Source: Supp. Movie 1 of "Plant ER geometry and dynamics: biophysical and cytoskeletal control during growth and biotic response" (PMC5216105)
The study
The authors review how the shape and movement of the plant ER are measured, which molecular factors may control them, and how they relate to growth and to interactions with other organisms. The ER is described as an interconnected network of thin tubules and flattened sheets (cisternae), with three-way junctions, blunt ends and closed polygons.

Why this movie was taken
It is the introductory illustration of the cortical ER, the part of the network near the cell surface. It shows living tobacco leaf epidermal cells expressing GFP-HDEL, a fluorescent marker of the ER lumen (green); nothing else is labelled and no drug treatment or mutant is mentioned. Single panel, confocal microscopy, about 2 frames per second for about 30 s; the printed clock runs from 0.00 to 30.70 s. Scale bar 5 µm. The file repeats many frames, so successive frames can be identical.

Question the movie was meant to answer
Over about 30 s, do the form and position of the cortical ER network change or stay the same, and in which parts?

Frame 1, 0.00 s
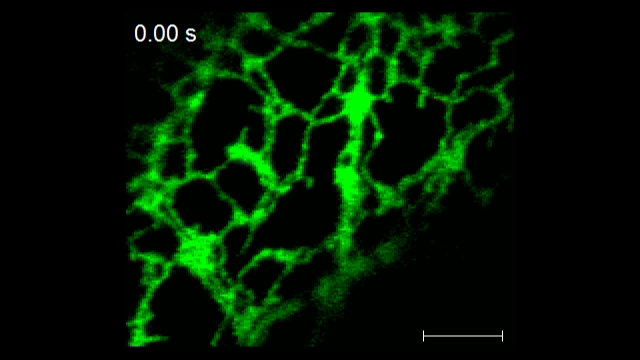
The cortical ER of a tobacco leaf epidermal cell is one continuous membrane compartment, spread through the thin layer of cytoplasm between the plasma membrane and the large vacuole. GFP-HDEL is retained in its lumen, so the signal maps the space inside the tubules and cisternae; cytosol, actin and motors are present but unlabelled. From other work, myosin XI motors pulling along actin do most of the extending and dragging of plant ER, RHD3-type GTPases fuse tubules into three-way junctions, reticulons curve the membrane, and ER–plasma membrane contact sites probably hold some points still. The movie asks which parts of this network hold their place and which remodel within about 30 s.

At the start the network is mixed and well connected. Thin tubules meet at three-way junctions and enclose polygons from about 1 to 5 µm across. Wider, brighter bodies, probably small cisternae or closely packed tubules, sit at several hubs and along a thick strand running through the middle of the network. Several tubules end blindly inside large polygons, including two short stubs beside the brightest hub; these could be growing, retracting or paused, which a single frame cannot tell. Toward one edge the ER looks diffuse, probably because the cortex curves out of the focal plane.

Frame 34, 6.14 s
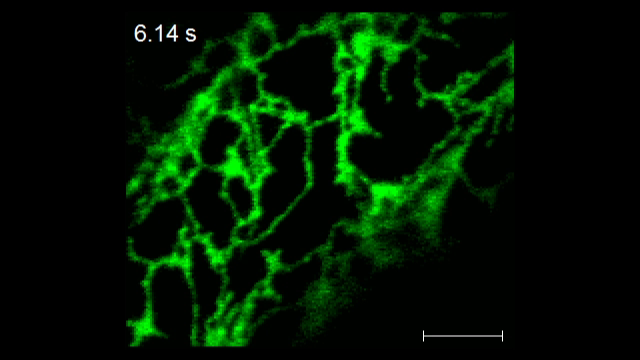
The cortical ER remodels heavily around a few points that hold still, within only 6 s. The large bright hub in the lower part of the network, probably a cisterna, shrinks over about 3 s and is replaced by narrow tubules, including long parallel ones. Along the central strand, ER bulges disperse and reappear elsewhere within a second or two, probably as myosin-driven streaming drags membrane and lumen along actin bundles.

Staying connected is not the same as staying still. The three-way junction beside the strand slides about 1.5 µm along its tubule at about 4 s and mostly returns by 6.1 s. The tubule below it loses its short stub, and its lower junction shifts nearly 4 µm, enlarging the polygon, yet the new bend lies where the stub ended. The two stubs inside the large polygon keep their tips within about 0.2 µm while the small polygons above open up. One becomes a tubule about 2.5 µm long because its base withdrew, not because its tip advanced. ER–plasma membrane contacts probably hold these tips, but no anchor is labelled.

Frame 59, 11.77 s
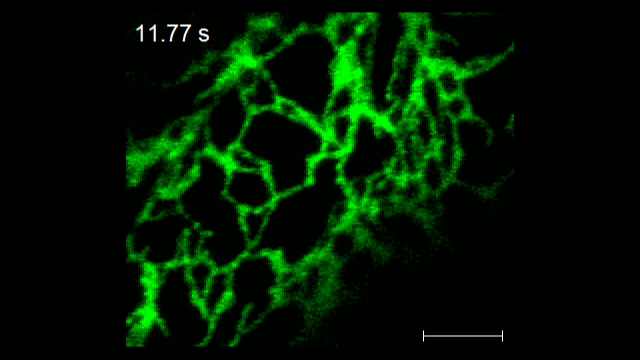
The cortical ER is closing one large gap and opening another, while several points stay fixed for over 5 s. To the right of the central strand, the big polygon stays open until about 8 s. Within roughly two seconds, tubules enter from above and from the thick ER below, dividing it into small meshes and parallel tubules. Such speed fits myosin-driven pulling along actin better than slow membrane growth. Meanwhile, the crowded tubules left of the strand thin out, leaving a polygon about 5 µm wide, so ER is probably being redistributed.

The blind tubule hanging in the right-hand polygon keeps its tip in place while its shaft and base swing, strengthening the case for a tip anchor. The strand's side stub also holds its tip until arriving ER joins it, probably by RHD3-type fusion. The bend noted earlier stays put even as its attached tubules are exchanged, suggesting that anchors outlast individual tubules.

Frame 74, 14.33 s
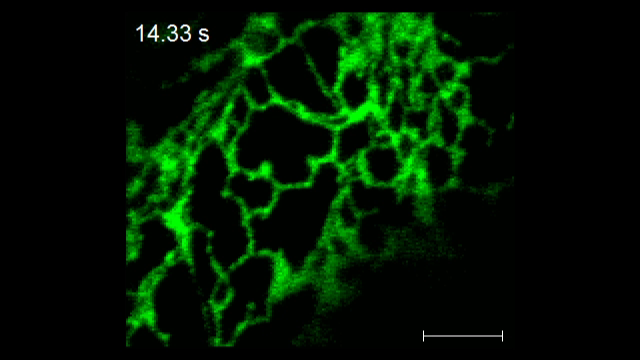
The cortical ER passes through a brief tangle and then settles into a simpler net. Right of the central strand, fine tubules crowd the remaining gap by about 12.3-12.8 s, and the mesh then opens into smooth, rounded polygons by 14.3 s. Tubules probably slide, merge and shorten under membrane tension once pulling eases, although some may leave the focal plane.

Left of the strand, the small triangular polygon narrows and is replaced by a single tubule, as expected if two tubules zip together and their junctions merge. Above, a thin tubule nearly 4 µm long appears within one half-second step, then joins the strand and divides the polygon. That speed suits myosin pulling, but peeling off neighbouring ER is also possible.

The stepped bend again keeps its position. Near the lower edge, a blind tubule's tip remains as a small spot while its shaft fades and its base is rearranged, again suggesting tip anchorage.

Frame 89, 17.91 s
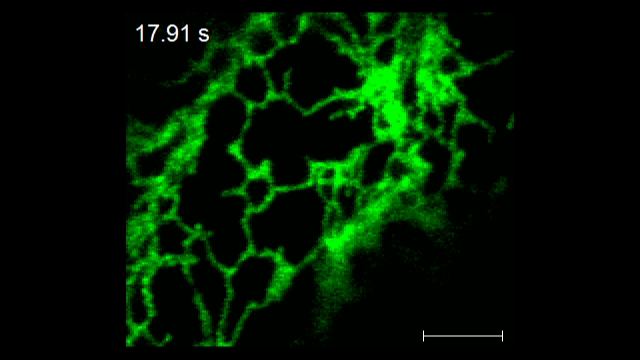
The cortical ER gathers membrane into a few dense bodies while anchored points around them hold. From about 15.9 to 17.4 s, ER right of the central net condenses from open polygons into a bright body several micrometres long, with blunt tubules projecting from it. Probably myosin-driven flow stalls and tubules pack together or widen into a cisterna; GFP-HDEL cannot distinguish these. Meanwhile, the paired tubules bordering the upper polygon close into a single tubule, probably by zipping. The tubule joining that border to the stepped bend slides toward the dense ER and is lost by 17.4 s, yet the bend stays.

The small polygon left of the bend contracts to roughly 1.5 µm wide, leaving a blind tubule whose tip marks the polygon's former edge. Near the lower edge, the polygon's border now bends at the earlier residual spot, so that probable anchor seems to have been reused.

Not every blind end is anchored: a new one lengthens from the border into the upper polygon by about 1.5 µm in the last second, so here the tip itself advances, probably pulled by myosin.

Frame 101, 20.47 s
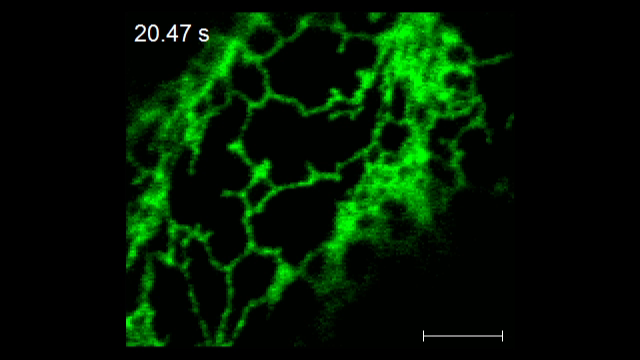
The dense ER that had gathered on the right is pulled apart again, so packing was a passing state rather than a stable cisterna. Its compact body holds until about 18.9 s, then breaks within half a second into tubules and small meshes that shift away from the polygons. This abruptness suggests renewed myosin pulling, though the body may partly have left the focal plane.

As membrane withdraws, fixed points are exposed. The two short branches beside the dense body keep their tips within about 0.1 µm while their bases are rearranged. The stepped bend itself flattens by 18.9 s as the small meshes leave: its lower corner moves about 0.6 µm, while its upper corner remains as a stub whose tip hardly shifts. Another stub hangs where the upper polygon's border used to run. Many blind ends here are thus probably anchored remnants, not growing tips.

In contrast, the blind tubule that had just advanced into the upper polygon falls back against the polygon's wall by 18.4 s, shortens to a nub and is gone by 20.5 s, as expected if its tip never gained an anchor. The blind tip left of the shrinking small polygon stays put.

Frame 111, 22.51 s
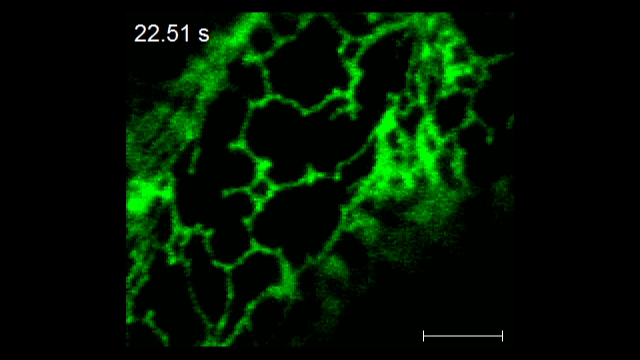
The cortical ER on the right keeps streaming while the quieter net catches some of its tubules. Its densest part shifts from the upper to the lower region within about 1.5 s, probably through myosin pulling, although changes in focus could contribute. A gap about 3 µm wide opens behind it, and lower down thick ER clears to leave one smooth tubule along the polygon's edge.

The stub hanging into the upper polygon shows what an anchored tip can do. Its tip stays still while the polygon's border shifts toward it, and by 22.5 s the two are joined around a new small mesh, probably by RHD3-type fusion, though overlap is possible.

The opening of the small polygon left of the former step shrinks from about 1.2 to 0.7 µm across. Its blind tubule lengthens from the base while the tip holds, as expected if tension shortens the loop against an anchor. The compact node left where the step flattened also holds as the tubules on its right are rearranged.

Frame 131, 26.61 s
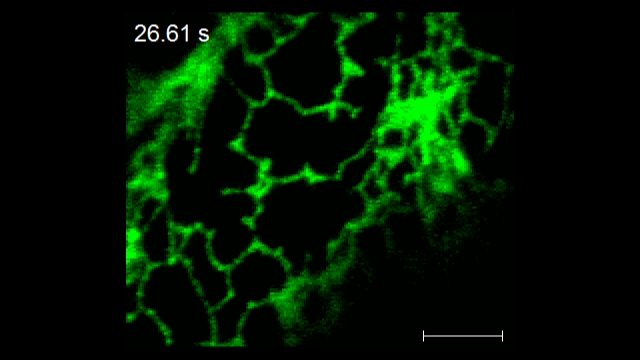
The cortical ER keeps shedding small loops while dense ER on the right is regathered. The shrinking polygon left of the former step closes into a compact node by 24.6 s. Its blind tubule keeps its tip and the node at the former step also holds, as expected if tension draws a loop shut between anchors, although a hole below resolution could remain.

The small mesh beside the upper polygon has opened by 23.0 s, so the connection seen at 22.5 s was brief or only overlap. The polygon's wall then slides left by about 1 µm and takes up the hanging stub by about 25 s: the wall came to the tip, not the tip to the wall. Below it, another stub's tip stays put, so its shaft lengthens from the base.

Near the lower edge, two converging tubules become a Y as their junction moves up by over 1 µm, probably by zipping.

On the right, dense ER collects into a body about 4 µm long. A polygon opens beneath it by 25.1 s, then narrows from roughly 2.4 to 1.3 µm. Renewed packing so soon after dispersal suggests intermittent myosin pulling, with focus changes possible.

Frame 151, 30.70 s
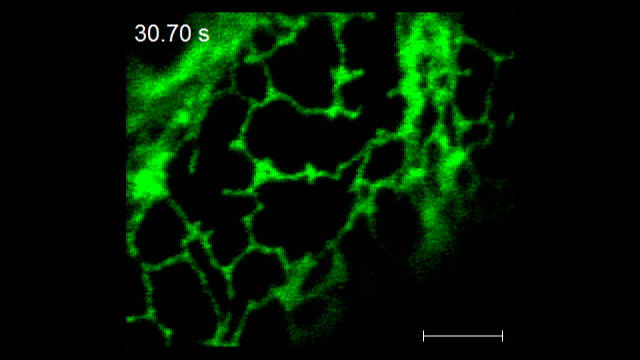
The cortical ER ends the movie as it began, with a streaming domain beside a nearly static net. On the right, the dense body shifts upward, splits into two bright masses by 28.7 s, and by 30.7 s is drawn out into long parallel strands, leaving a polygon about 2.5 µm wide beside them. This alignment fits myosin pulling along an actin bundle, though actin is unlabelled.

Left of these strands, the node at the former step and the blind tubule's tip hold again, and the closed loop remains a compact node, so its closure lasts. Below it, the tubule that looked broken at 26.6 s is continuous again by 27.1 s. It was continuous before the gap too, so a thin or out-of-focus stretch is more likely than scission followed by fusion.

Near the lower edge, the Y-junction slides back by about 0.7 µm by 28.1 s, and its arms then run close together, so the earlier zipping was not a stable end state.

Over 30 s, then, probable anchors keep their positions while the tubules between them, and especially the dense ER, remodel.

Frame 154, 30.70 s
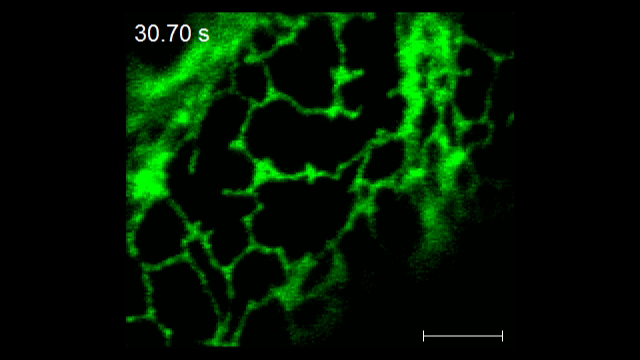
The cortical ER shows no new behaviour here: the clock still reads 30.70 s and every tubule, junction and blind end is unchanged. This is the same time point repeated, so the stillness is not a pause in streaming and says nothing more about how stable the network is.

The movie's answer therefore rests on the preceding 30 s. Position persists at a few bends, junctions and blind tips, while the tubules between them and the dense, streaming ER change form within seconds. The fixed points are still only probable anchors. In other work, ER–plasma membrane contact sites containing NET3C and VAP27 hold plant ER in place, but GFP-HDEL reports only the lumen, so this movie cannot show whether such contacts, or actin and myosin, lie at these sites.

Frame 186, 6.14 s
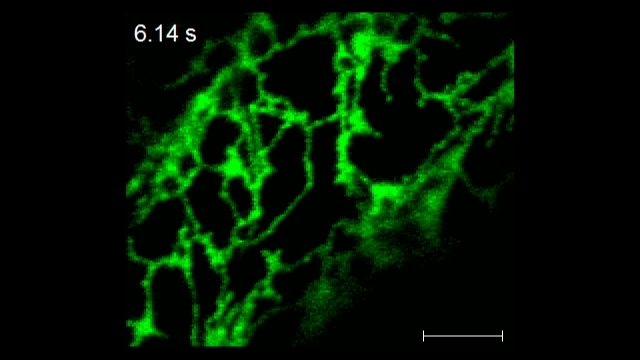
The cortical ER has not reverted to an earlier form: the clock restarts, so this is a replay of the first seconds, and the jump from 30.70 s is not biology. The replay adds evidence for probable anchors. The central strand's side stub keeps its tip within about 0.2 µm from about 1 to 6 s, while the strand at its base goes from a thin tubule to a thick bulge. So this point was already fixed before the interval where it was first noted.

Nearby, a blind tubule rises about 3 µm from the thick ER into the polygon by 3.6 s, folds back by 4.1 s and is gone by about 4.6 s, probably pushed or pulled out by streaming and lost because its tip found no anchor.

Comparing start with end, a node at 30.70 s lies almost where that side stub's tip was, and a blind end lies within about 0.5 µm of the hanging tubule's tip. Anchors may outlast their tubules, but roughly a quarter of the network's area lies that close to some junction or tip, so these matches could be chance.

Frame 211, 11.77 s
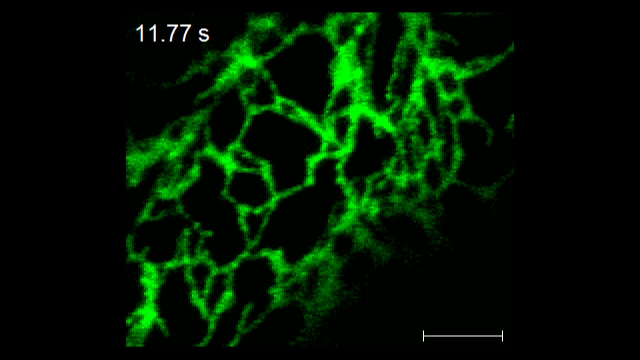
The cortical ER follows the same course as before because this is still the replay, but a second pass shows how the stepped bend arises. The bend holds its place while a blind tubule extends about 1.5 to 2 µm beyond it by 9.7 s, probably drawn out by myosin. By 10.2 s a tubule links the bend to the strand's lower end, probably through RHD3-type fusion. By 11.8 s that direct link is gone, and the bend connects to the strand about 1.5 µm higher through a step. The link probably slid along the strand, with the bend anchored, though replacement by another tubule is possible.

The strand's lower end is another probable anchor, missed earlier: it stays within about 0.5 µm throughout, first as a blind end and finally as a kink. The side stub's tip also outlasts its fusion, since a short stub remains there after the bright ER at the new junction shifts away.

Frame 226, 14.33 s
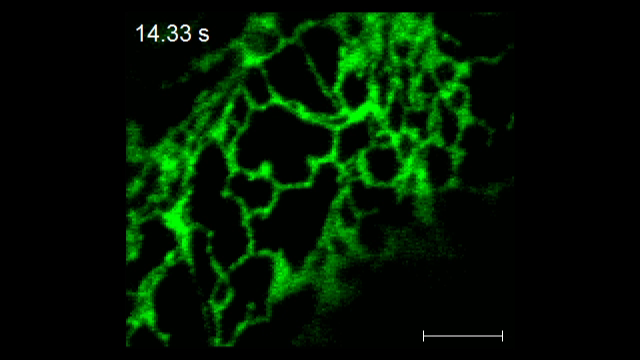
The cortical ER is still in the replay, and this second pass shows how tension reshapes polygons around fixed points. Below the large central polygon, a narrow mesh between two nearly parallel tubules closes into a single border by 13.8 s, probably by zipping. Its former corner remains within about 0.5 µm as a compact node jutting into the polygon. The stepped bend juts in on the other side, so the border between them curves as if stretched between two anchors, while the polygon's right edge shifts outward by nearly 1 µm.

On the left, one blind stub keeps its tip while dense ER around its base is rearranged, and by 12.8 s that tip has become a bend in a longer tubule. This extends the pattern seen elsewhere: a blind tip can become part of a connected tubule without moving. Reuse of an ER–plasma membrane contact would explain it, but a new tubule crossing the same place by chance is possible.

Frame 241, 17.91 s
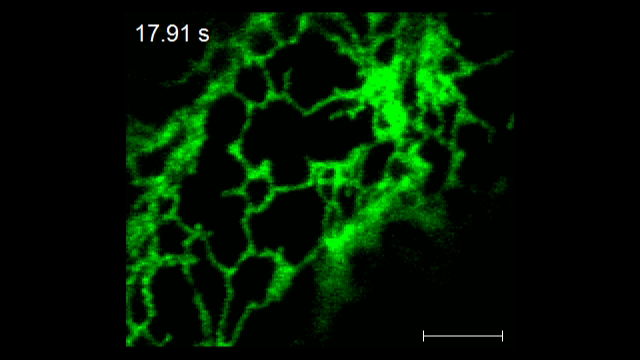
The cortical ER is still in the replay, and this pass shows the quiet net losing its side connections to streaming ER. Left of the central polygon, the thick ER that bridged the net to the left-hand streaming region thins to a loop and withdraws by 15.9 s. The polygon's wall stays close to its place, keeping a compact node that juts toward the lost bridge. Probably myosin pulls the bulk ER away while an anchor retains this remnant.

In the upper polygon, the dividing tubule that had appeared before 14.3 s shifts right and is lost by about 16.4 s, probably by merging with the dense ER there, so its junctions lasted only about two to three seconds. Near the lower edge, a loop about 1 µm wide becomes a single tubule, probably by zipping, while the junction above it holds.

The stepped bend holds too: by 17.9 s, new ladder-like meshes adjoin it where only thin tubules lay half a second earlier, so anchored points can quickly regain connections, although focus changes may contribute.

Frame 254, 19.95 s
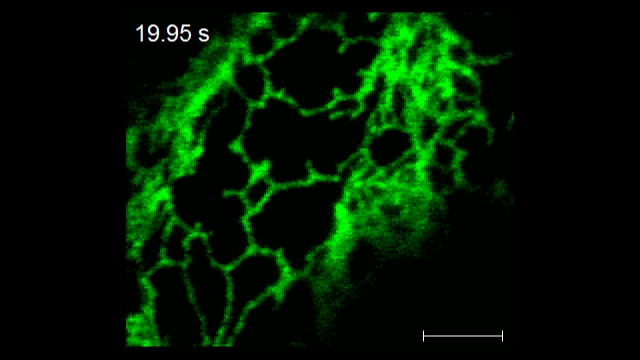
The cortical ER is still in the replay, and this pass shows that the gathered ER breaks up in stages. The lower bright mass loosens into meshes by 18.4 s, but the upper one stays compact until about 18.9 s and is pulled into strands by 19.4 s. Separate actin bundles probably drag the two parts at different times, although focus changes may contribute. Below, one gap goes from a narrow oval to a wedge to a rounded polygon about 2.5 µm wide, as expected if membrane tension rounds it once pulling eases.

The ladder-like meshes pull away from the stepped bend by 18.4 s and are gone by 18.9 s, so those connections were brief. The step straightens as they go, as if they had been pulling it sideways, and their old corner remains as a stub. On the streaming domain's far side, a blind end also stays within about 0.5 µm, so probable anchors flank the moving ER on both sides.

Near the lower edge, a wedge-shaped body, probably a small cisterna, loses about a fifth of its area and puts out a short spur: sheet-like ER can reshape even within the quiet net.

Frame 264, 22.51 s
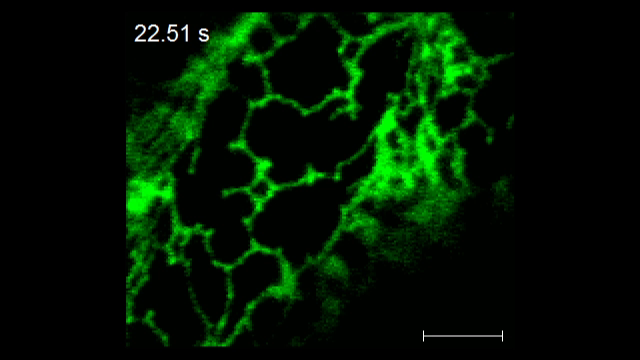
The cortical ER is still in the replay, and this pass shows tubules being drawn out of moving ER that leaves one end behind. Where the central polygon's lower border meets the streaming domain, a small kink stays put while bulk ER retreats from it. It lies within 0.5 µm of where the central strand's lower end was held before 12 s, so an anchor may have been reused. The connecting tubule lengthens from about 2 µm at 21.5 s to about 3 µm by 22.5 s, as expected if myosin pulls one end and an anchor holds the other.

The rounded polygon seen at 19.95 s narrows to about 1 µm within a second and nearly closes by 21.5 s, so smooth shape does not mean stability.

Below the upper polygon, two stubs become one short bar that looks detached from about 21.5 to 22.0 s, then rejoins the border. Its left tip barely moves. A thin or out-of-focus link more likely persisted than true scission followed by fusion.

On the left, a blind tip that clearing ER had exposed by 19.4 s keeps its place, whereas a bright mass gathers farther down within half a second.

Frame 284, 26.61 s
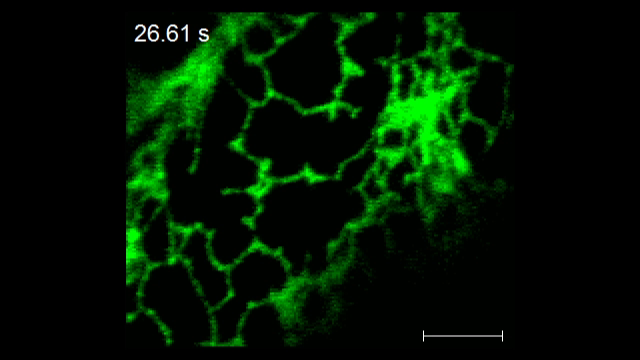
The cortical ER is still in the replay, and this pass shows that even the streaming domain's inner edge probably has an anchor. At 22.5 s this spot is the apex of the dense ER on the right. When the mass drops by 24.1 s, a bright node stays behind on a thin tubule. The node becomes a mesh corner by 25.1 s, and dense ER regathers next to it by 26.6 s. Throughout, it moves by less than about 0.5 µm, so bulk ER seems to flow past a held point, although chance overlap is possible.

Streaming ER also adds to the quiet net. At the lower left, it clears to leave a smooth tubule that by 25.1 s closes a polygon nearly 4 µm wide and still borders it at 26.6 s. Elsewhere a link moves off: the tubule joining the upper polygon's right wall to the streaming domain slides to the edge of the imaged area by about 24.6 s, so it may persist out of view. A small triangular swelling, perhaps a cisterna, stays on that wall.

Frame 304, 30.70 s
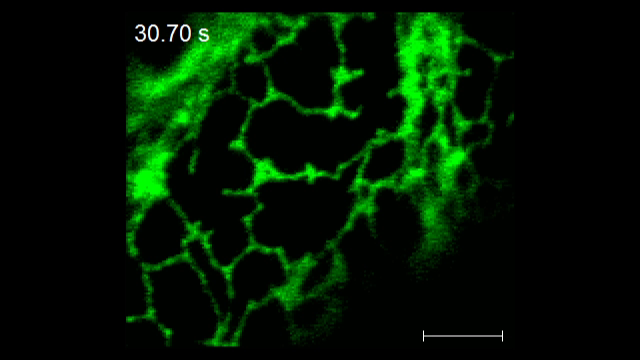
The cortical ER is still in the replay, and this pass shows that a link between quiet and streaming ER can form and break while its endpoint stays put. The triangular swelling on the upper polygon's right wall ends in a pointed tip, separated by more than 1 µm from a blunt tubule on the streaming side. At 28.1 s a tubule bridges that gap, but by 28.7 s it is gone and the tip lies where it was before, so the link lasted less than about a second. Brief fusion followed by myosin pulling could explain this, although overlap without fusion is possible.

The streaming domain's inner edge has other probable anchors. The corner where it meets the central polygon's lower border stays within about 0.5 µm while the dense ER beside it is drawn out. Above, a short stub keeps its tip from about 28.1 s as bulk ER shifts.

On the left, a bright mass gathers between 29.2 and 30.2 s, so regathering is not confined to the right-hand domain.

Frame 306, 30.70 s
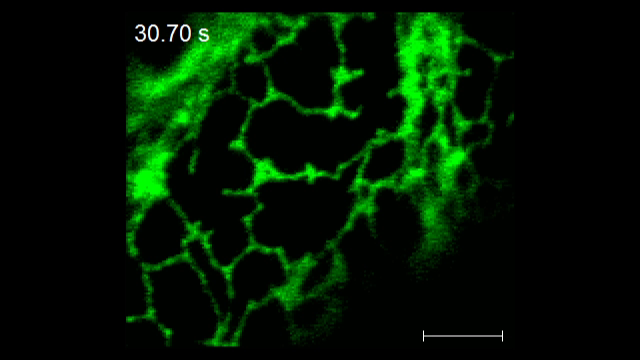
The cortical ER does not change here: the clock stays at 30.70 s, and every tubule, junction, blind end and dense strand is the same as before. This is the last time point held on screen, so even the streaming domain looks still, and its stillness is not a pause in myosin-driven movement.

The replay showed the same 30 s of the same region again, so it revealed more probable anchors but did not test them independently. The answer is unchanged: a few bends, nodes and blind tips keep their positions, while the tubules between them and the dense ER remodel within seconds. Whether ER-plasma membrane contacts hold those points, and whether myosin pulling along actin moves the rest, would need labelled contact-site proteins and actin or an actin-disrupting drug, because GFP-HDEL reports only the lumen.

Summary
The cortical ER in these tobacco epidermal cells is a continuous lumen that remodels within seconds, while a few points hold. From other work, myosin XI and actin move plant ER, RHD3-type proteins fuse tubules, and contact sites tether ER to the plasma membrane; only luminal GFP-HDEL is visible here. At 0 s, tubular polygons surround a bright hub and central strand. By about 6 s, the large lower hub has loosened into tubules. Between 8 and 14 s, one large gap is subdivided and others open, leaving a simpler net in the middle. ER on the right then gathers by 17.4 s, breaks up between 18.4 and 19.4 s, regathers by 26.6 s and is drawn into parallel strands by 30.7 s, probably by myosin. Meanwhile, the central net changes slowly: a small loop shrinks from about 18 s and is a closed node by 24.6 s, while nearby blind tips stay put. Later frames replay this sequence exactly.

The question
The network's overall form changes, while certain points keep their position. The right-hand domain and left edge reorganise within about a second: their pattern correlates with itself only at about 0.6 after 1 s throughout. The central net is clearly quieter only after about 14 s, when that correlation rises from about 0.67 to 0.82; few of its tubules match the 0.00 s frame. Comparing 20.47 s with 30.70 s, the node at the former stepped bend, the blind tip left of the closing loop and several junctions coincide to within about 0.5 µm, while the dense ER differs completely. The movie answers clearly which parts moved or persisted in this region. It answers only partly for cortical ER generally, because it shows one region in one focal plane, and not at all for mechanism.

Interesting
1. Many blind ends keep their tips while their bases move. Beside the closing loop, the tip stays within about 0.1 µm (root mean square) from 15 to 30.7 s. They may be tethered remnants rather than growing tips. Other work found ER pulled with optical tweezers hooking at fixed sites [PMC4809892], and the contact-site protein SYT1 at stable spots on stationary ER [PMC5100027]; a stationary organelle could also hold a tip. Confidence: high for the behaviour, moderate for tethering. Test: co-image NET3C, VAP27 or SYT1, and cut tubules with a laser to see whether tips recoil.

2. Fixed points can outlast their tubules. The stepped bend holds while its connections are exchanged (9.7–17.9 s), then its lower corner shifts about 0.6 µm as the step flattens. This suggests reusable anchors that could preserve network layout. Confidence: moderate for points followed continuously, low for points that vanish and reappear, since about a quarter of the network's area lies within 0.5 µm of some junction or tip. Test: track many points against randomised positions, with contact-site markers, in wild type and tether mutants.

3. Dense ER gathers and disperses within seconds on the right, and on the left by 22.5 s and again by 30.2 s. Flow may stall and restart, packing tubules or briefly forming cisternae. Confidence: moderate for gathering, low for cause, because focus may shift. Test: fast volume imaging with membrane and actin markers, in myosin XI mutants and with latrunculin B.

